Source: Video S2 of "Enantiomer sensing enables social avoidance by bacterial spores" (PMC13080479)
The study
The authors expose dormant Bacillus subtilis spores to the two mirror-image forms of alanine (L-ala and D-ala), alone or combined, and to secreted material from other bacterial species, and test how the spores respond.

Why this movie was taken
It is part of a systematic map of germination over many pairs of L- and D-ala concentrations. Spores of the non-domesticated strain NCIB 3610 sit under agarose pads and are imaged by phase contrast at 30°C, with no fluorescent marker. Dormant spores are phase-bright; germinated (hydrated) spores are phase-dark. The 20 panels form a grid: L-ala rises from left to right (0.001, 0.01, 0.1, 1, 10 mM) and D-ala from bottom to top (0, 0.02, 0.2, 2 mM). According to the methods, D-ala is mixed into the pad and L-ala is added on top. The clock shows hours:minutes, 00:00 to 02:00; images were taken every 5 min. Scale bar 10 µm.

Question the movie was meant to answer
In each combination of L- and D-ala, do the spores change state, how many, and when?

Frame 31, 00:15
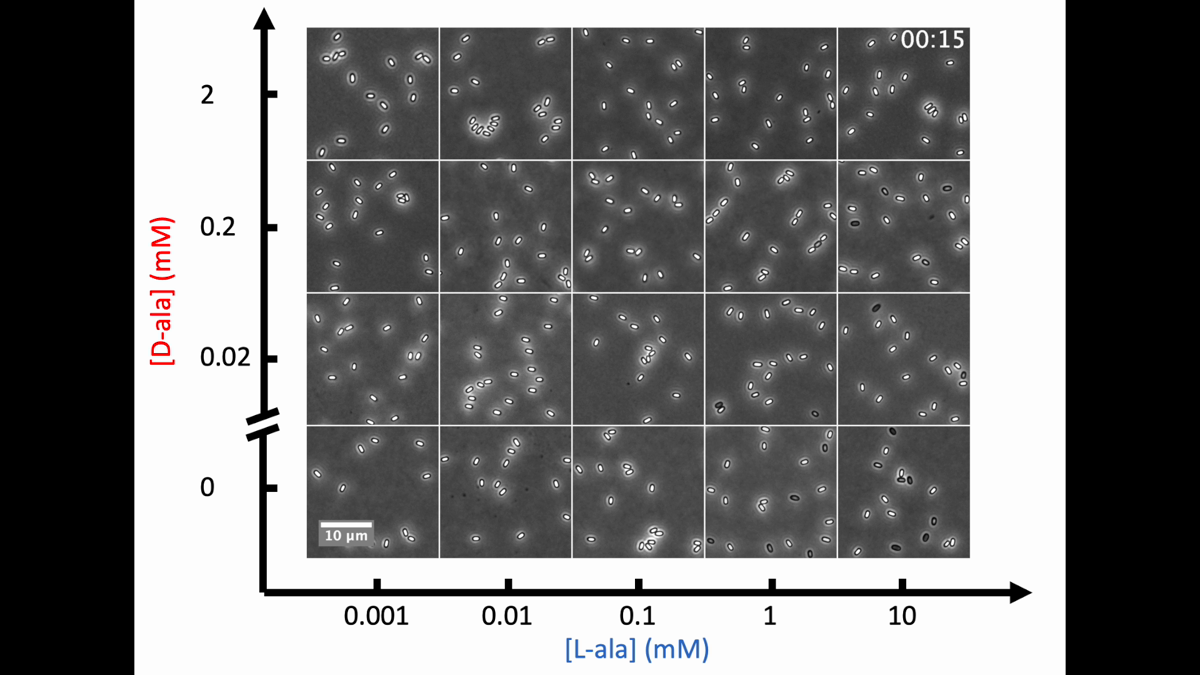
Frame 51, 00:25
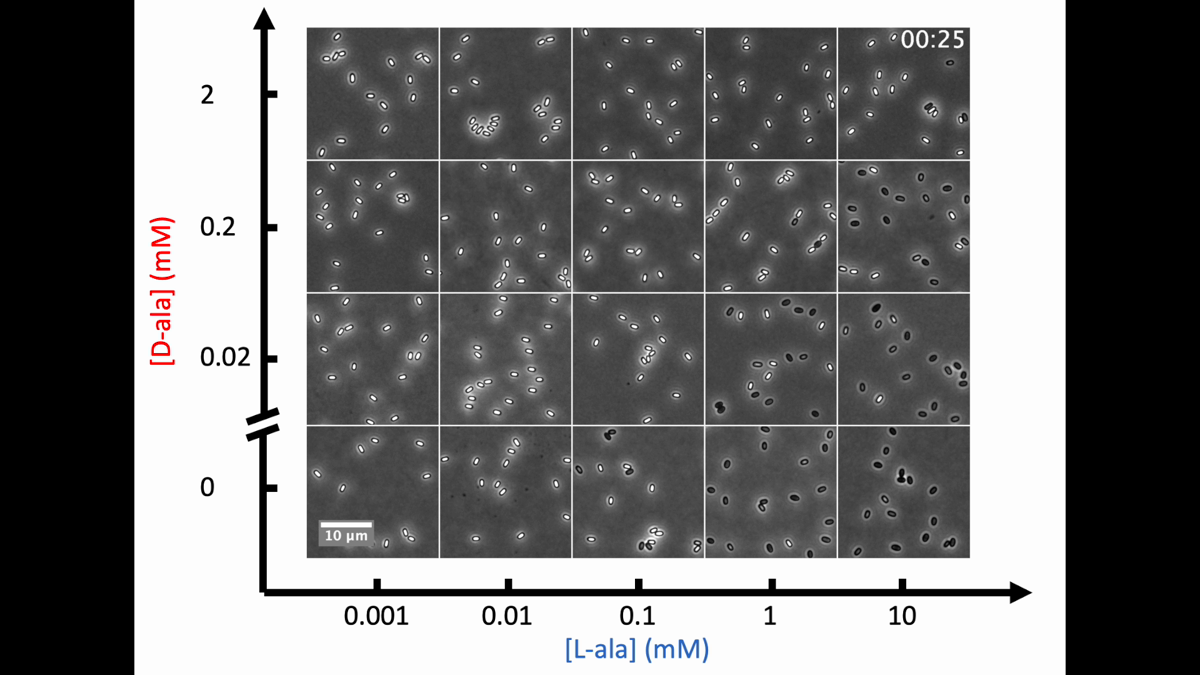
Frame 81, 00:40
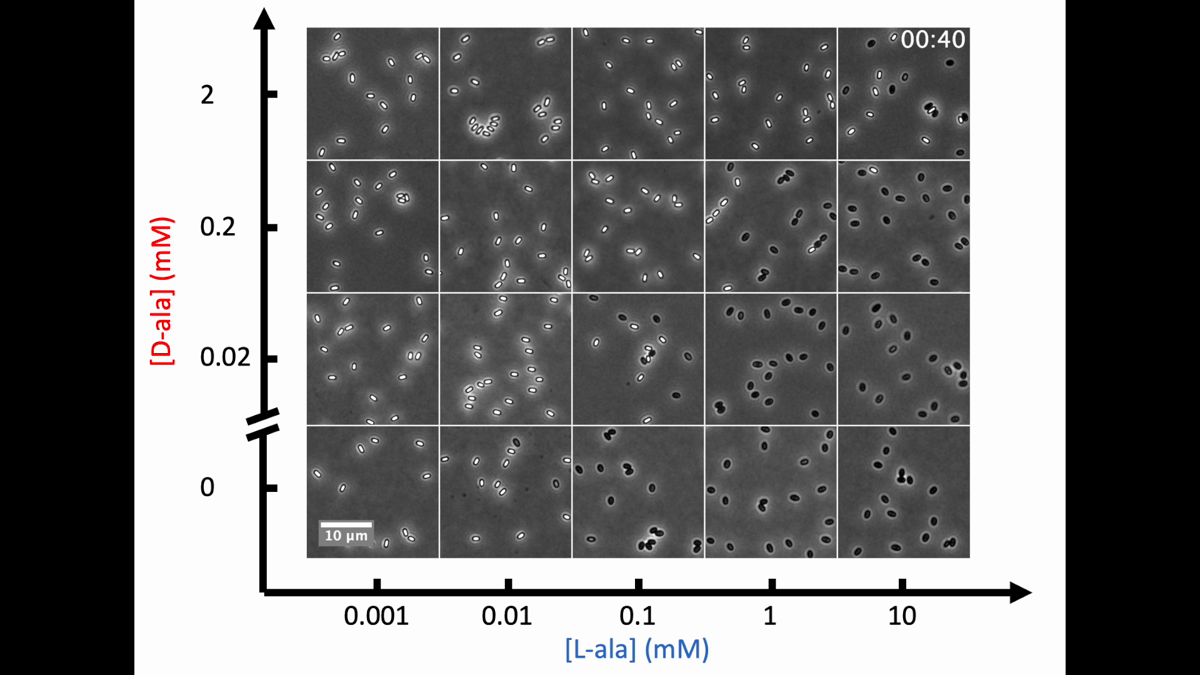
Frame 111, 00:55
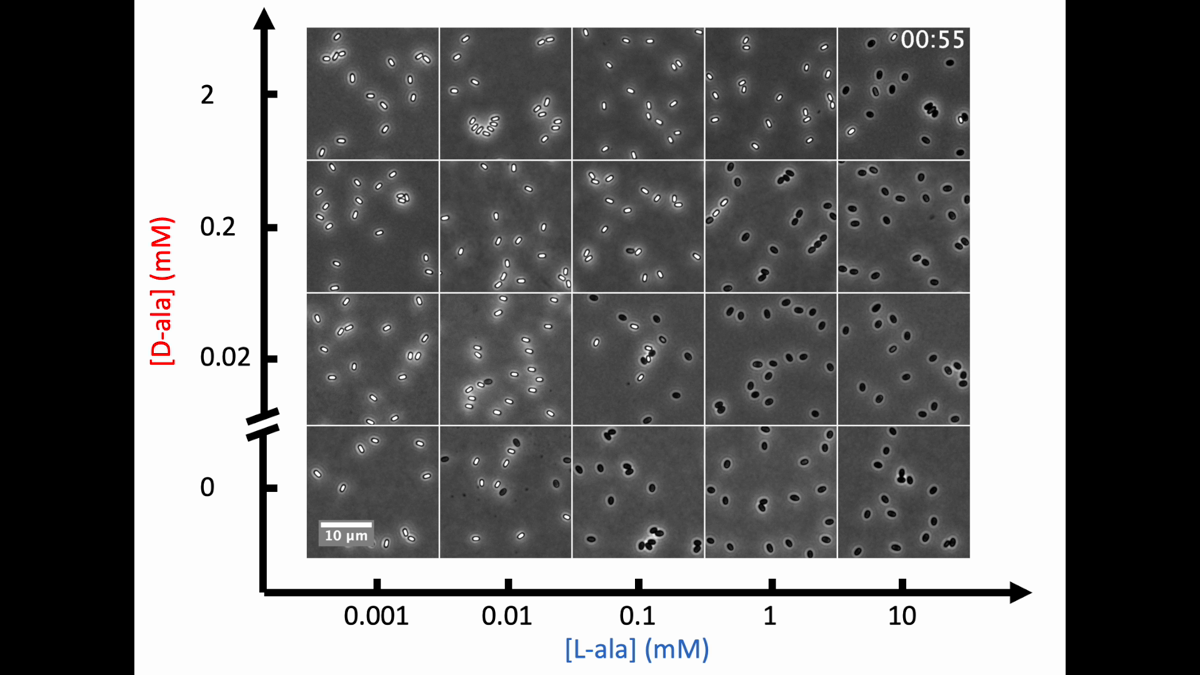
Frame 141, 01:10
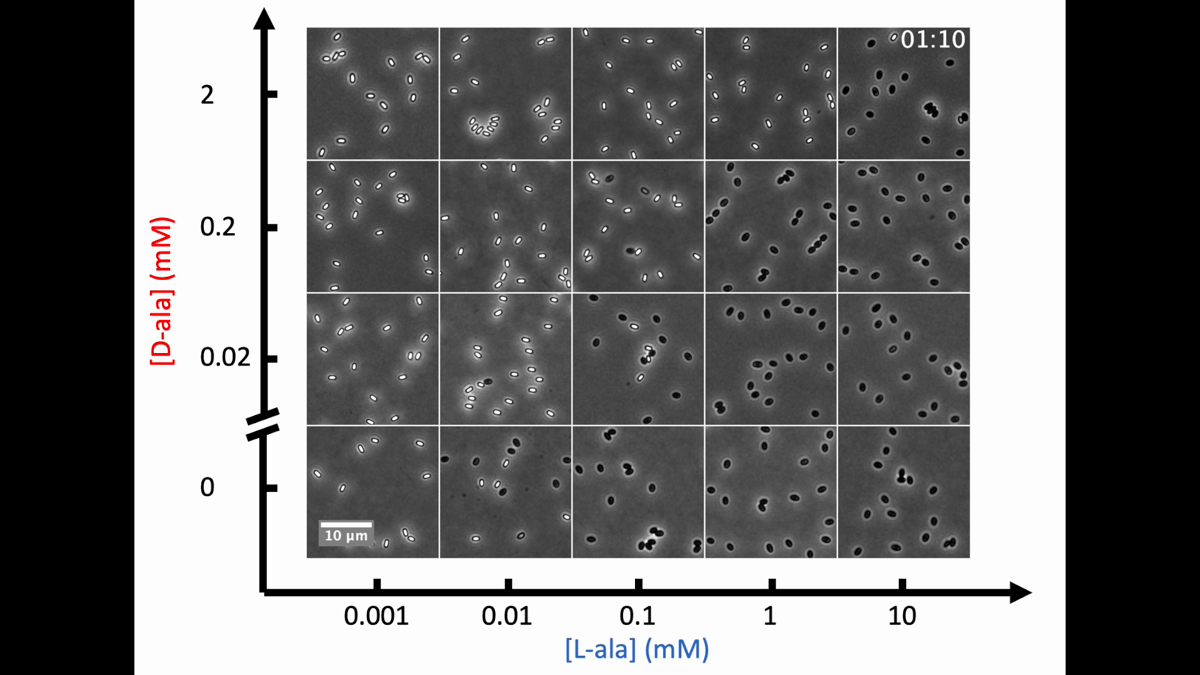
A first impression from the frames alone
Spores follow the L:D ratio in both extent and timing over a 100-fold range of absolute dose. Seen: at 5:1 all three panels reach about half hydrated by 00:35-00:40 and nearly all by 01:40. Both 50:1 panels reach most spores by about 00:25. All three 0.5:1 panels yield only one to three responders. Known: D-alanine antagonises L-alanine germination through GerA. Inference: the spore reads relative rather than absolute alanine, so a neighbour that secretes D-alanine could veto germination even in rich L-alanine. The switch lies between 0.5:1 and 5:1 and only about 10-25 spores are visible per panel, so its steepness is unresolved.

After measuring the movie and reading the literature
Spores respond to L:D alanine ratio, not dose
Panels with the same ratio of L-alanine to D-alanine show similar spore germination (41 of 42 spores at 5:1 but only 6 of 54 at 0.5:1) across a 100-fold range of dose, which is what the source paper itself reports, plots and models.

Two limits first: the movie cannot identify the receptor, and its fields are too small to prove that timing is identical within a ratio (57% power for a 10-min shift).

Dormant Bacillus subtilis spores germinate in L-alanine and are held back by D-alanine. The first reader saw that panels with equal L:D ratio behave alike. I tracked single spores through the 25 distinct time points.

The observation holds. At 50:1, 36 of 36 spores germinate, with medians of 25 min at both doses, which differ 10-fold. At 5:1, 41 of 42 germinate, with medians of 45, 35 and 40 min over a 100-fold dose range. At 0.5:1, only 6 of 54 germinate (1/20, 3/17, 2/17), and at 0.05:1 none of 45. Ratios differ sharply (p = 4e-9 and 1e-17). Neither enantiomer alone explains this: 2 mM D-alanine is overcome by 10 mM L-alanine (13/13), while at fixed L-alanine the D-alanine level changes the outcome. Drift is about a pixel. Against a perfect collapse, the lowest-dose 5:1 panel is slowest (p = 0.056). Video S1 has one mixture, at 0.5:1, where 3 of 6 spores darken; it cannot test the law.

The best explanation is competition for one receptor. The published constants predict nearly equal occupancy along each diagonal. The receptor is inferred from other evidence: gerA deletion abolishes germination on three supernatants, removing D-alanine restores it on another, and independent mutant work treats D-alanine as a competitive inhibitor. The rule applies only where D-alanine is present: without it, L-alanine dose matters.

All of this is in the source paper. Fig 2 shows these panels, the rate map and the model. Fig S2 gives timing curves for every pair, with at least 250 spores per experiment, and the ratio plot, which also resolves the switch between about 0.5 and 5 that the reader left open. The idea of a neighbour vetoing germination is the paper's main claim; Fig 4 shows spores staying dormant on B. megaterium supernatant.

Some published values fit less well. At 0.5:1, final extents read by eye are about 4%, 19% and 2%, and rates lie below the one-site prediction. At 50:1, the plotted curve starts about 5 min earlier at the higher dose, but not at 5:1, and the movie does not show it. Near-threshold variation between pads or L-alanine delivery could explain these; neither was tested. The finding is real, well explained and already reported.

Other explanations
1. D-ala level alone: 2 mM D-ala gives 13/13 at 10 mM L but 0/14 at 0.1 mM L. Under 3%.
2. L-ala level alone: at fixed L, D-ala changes the outcome, p <= 4e-5. Under 1%.
3. Non-competitive inhibition by D-ala: more L-ala restores full germination in 3 of 3 D-ala rows. Under 5%; not excluded directly, since binding is not measured.
4. L-ala delivery: it is added on top of the pad while D-ala is pre-mixed. May add to early lag; cannot by itself keep panels dormant for 2 h by ratio. About 5% as main cause. No movie can separate it from lag.
5. Artefact: drift at most 1 px and zero events in silent panels. Under 2%.

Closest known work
PMC13080479 (opened; the source): same finding, same images, larger N, finer ratios, same mechanism and same ecological reading. Nothing essential is left as new.
PMC8617281 (opened, passages): D-ala called a competitive inhibitor of L-ala in B. subtilis; D-ala varied at fixed 1 mM L-ala; GerAB pocket mutants. No ratio map in the passages read.
PMC3359204 (opened, passages): D-ala a well-known inhibitor of L-ala germination; no ratio test.
PMC13345283 (opened, passages): prophage decision set by the ratio of two autoinducers over a 1,000-fold range; different system.
PMC12077093 (keyword check only): no match for D-alanine.

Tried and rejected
Two earlier detectors split clusters into fragments and undercounted germination (for example 19/30 at 1 mM L, D = 0, where all spores look dark); replaced by a check, which gives 17/17 there. Checks crashed. One-site model against published rates: explains the collapse, over-predicts rates at 0.5:1. Searches for an earlier two-dimensional D/L map in print found none beyond the source; the older kinetics paper it cites (ref 26) was not read.

